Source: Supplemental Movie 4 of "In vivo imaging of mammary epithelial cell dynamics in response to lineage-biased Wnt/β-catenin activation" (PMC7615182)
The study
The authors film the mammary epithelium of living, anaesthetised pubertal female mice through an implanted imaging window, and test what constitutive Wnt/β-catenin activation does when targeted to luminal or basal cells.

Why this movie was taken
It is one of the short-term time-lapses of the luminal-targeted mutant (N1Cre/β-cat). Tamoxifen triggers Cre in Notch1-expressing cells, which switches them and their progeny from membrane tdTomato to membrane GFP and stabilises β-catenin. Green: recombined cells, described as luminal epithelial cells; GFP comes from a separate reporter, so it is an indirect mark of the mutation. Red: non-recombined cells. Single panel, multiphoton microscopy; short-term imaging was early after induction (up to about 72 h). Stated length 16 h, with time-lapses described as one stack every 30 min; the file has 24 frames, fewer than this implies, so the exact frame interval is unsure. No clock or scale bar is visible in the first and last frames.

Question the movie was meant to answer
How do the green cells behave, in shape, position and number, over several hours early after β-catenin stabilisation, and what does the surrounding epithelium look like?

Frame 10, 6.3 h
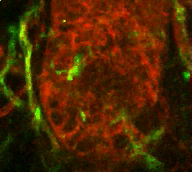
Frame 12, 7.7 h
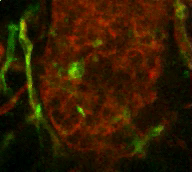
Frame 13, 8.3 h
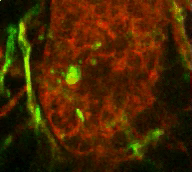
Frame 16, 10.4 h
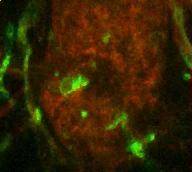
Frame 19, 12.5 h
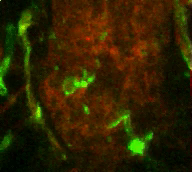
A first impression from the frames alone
A motile cell inside the epithelium appears to leave stable membrane beads where its processes ended. Seen: fragments lie beside the cell from 3.5 h. From 5.6 h one bead sits on the flank side and one near the former tip. Several separate beads are clear at 8.3-9.7 h, with a possible faint thread from the flank-side bead to the cell at 9.7 h. After the cell moves at 10.4 h, two beads keep their spacing to the end, apart from a clear connection. Known: migrating cells can leave retraction fibres and migrasomes, and process tips can be pinched off. Inference: neighbours may hold the cell's old attachment sites as membrane remnants that outlast the contact by hours, marking its path and perhaps passing material to unrecombined cells. Out-of-plane tethers, apoptotic fragments or unrelated thin processes remain possible.

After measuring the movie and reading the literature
Withdrawn cell arm leaves lasting membrane spots
One green cell in a living mouse milk duct drew in its arm and a small membrane spot stayed near the arm's old end for hours, but two other traced arms left none, and the images cannot show whether the spot is truly detached.

The decisive test, following each bead through the raw z-stack for a tether, cannot be run on this movie, and a control count came out against a general rule: 1 of 3 fully traced arm withdrawals left a lasting bead. The two in Movie S3 left none.

What is seen concerns one cell. Its flank arm thins into a string of lumps in frames 5-10, is separate dots in frames 11-15, and is only the far dot from frame 16. That dot is detected in 14 of 14 frames 11-24. A second spot appears at frame 9 beside the former tip and is detected in 15 of 16 frames, but its descent from the tip rests on proximity and a faint thread. The two keep a spacing of 41.0 ± 1.7 px. Width is about 2 µm on an estimated scale.

Several measurements weaken the reader's story. The cell's 'move' falls on a change of view: duct texture correlation drops to 0.44 from 0.77-0.87, while stroma stays at 0.86-0.91. Over frames 11-24 the cell shifts about 11 px and the beads 4-5 px, yet in frames 16-24 the tip bead shifts more than the cell. The thread is measurable to frame 14 only. The cell mainly rounds up, axis ratio 1.05, then looks larger and two-lobed. Another stable spot exists from frame 1 without any link to the cell, and the brightest upper spot has no traced origin.

I judge pearling and breakage of the one flank arm most likely (about 40%), closely followed by arms continuing outside the imaged slab (about 35%). Division with retraction-fibre remnants, cell death and unrelated cells remain. Migrasome identity, adhesion memory, transfer to neighbours and any effect of the β-catenin mutation are untested. Wild-type Movie S2 has no full withdrawal to compare.

Fig. S2A shows this very cell, starred, with unmarked dots; the passages I read mention protrusions but no remnants. The nearest opened paper reports severed retraction fibres in rounding Ras-activated cells in culture, and migrasomes have been imaged in other living tissues. What is left as new is a single, unproven example in a living duct.

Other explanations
1. Cross-sections of arms still attached above or below the imaged slab (about 35%). FOR: discrete z-subsets were displayed; view change at frame 16, which both beads survive as if extended in z; an unlinked stable spot from frame 1. AGAINST: the in-plane string breaks up in frames 11-14, before that change.
2. Mitotic rounding with retraction-fibre remnants, lobes as daughters (about 10%). FOR: axis ratio 1.05, then larger and two-lobed. AGAINST: rounding lasts about 4-5 frames, long for mitosis (established knowledge); size growth coincides with the view change; an S3 cell stays round without dividing; no nuclear label; shape-peak counts are not informative.
3. Apoptotic fragments (about 10%). FOR: death is documented in lesions (Fig. S2 legend); an S3 cell appears as lumps. AGAINST: the main cell is bright and branched to the last frame.
4. Unrelated cells or processes (about 5%), stronger for the upper spot.
Separate identity question: an intraepithelial immune cell (about 10%). FOR: branched shape; the FACS gate excludes CD45/CD31/Ter119 cells, so it does not test this. AGAINST: the authors track this cell as luminal and report luminal protrusions.
5. Noise or duplicated frames: rejected.

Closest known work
Nearest opened: PMC7614879, oncogenic Ras makes rounding mitotic epithelial cells sever retraction fibres. Same: rounding and broken thin attachments. Differs: culture, Ras, proven mitosis. What would be left as new: the same kind of breakage by one cell inside a living duct, if detachment were proven.
PMC12365025 (opened): migrasome review including in-vivo imaging in mouse spleen and liver, neutrophils and zebrafish; no mammary case in the passages read.
PMC8217050 (opened): mammary end bud cells highly motile, duct cells static; no fragments left by cells in the passages found.
PMC4331521 (opened): Notch1CreERT2 labels luminal cells, 98% of GFP+ epithelial cells after lineage-negative gating.
PMC9950420, PMC10397319 and PMC5290330: abstracts only; swellings on retraction fibres, and basal process withdrawal at division.

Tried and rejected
Noise and repeated frames: frame differences of 7-21 grey levels, beads several times the robust SD. Saturation: 0-4 pixels around the cell. Red bleed-through: beads persist after subtracting 30% red, and red at the beads is within about 20-25 grey levels of surroundings, mostly slightly higher. Automated isolated-spot counts in S2, S3 and S5 mix cell parts with spots and are not a control: 0-10, 2-10 and 5-19 per frame. Division: mask peaks vary 1-3 throughout, so inconclusive. Literature searches on ductal macrophages and cell remnants gave no direct match.

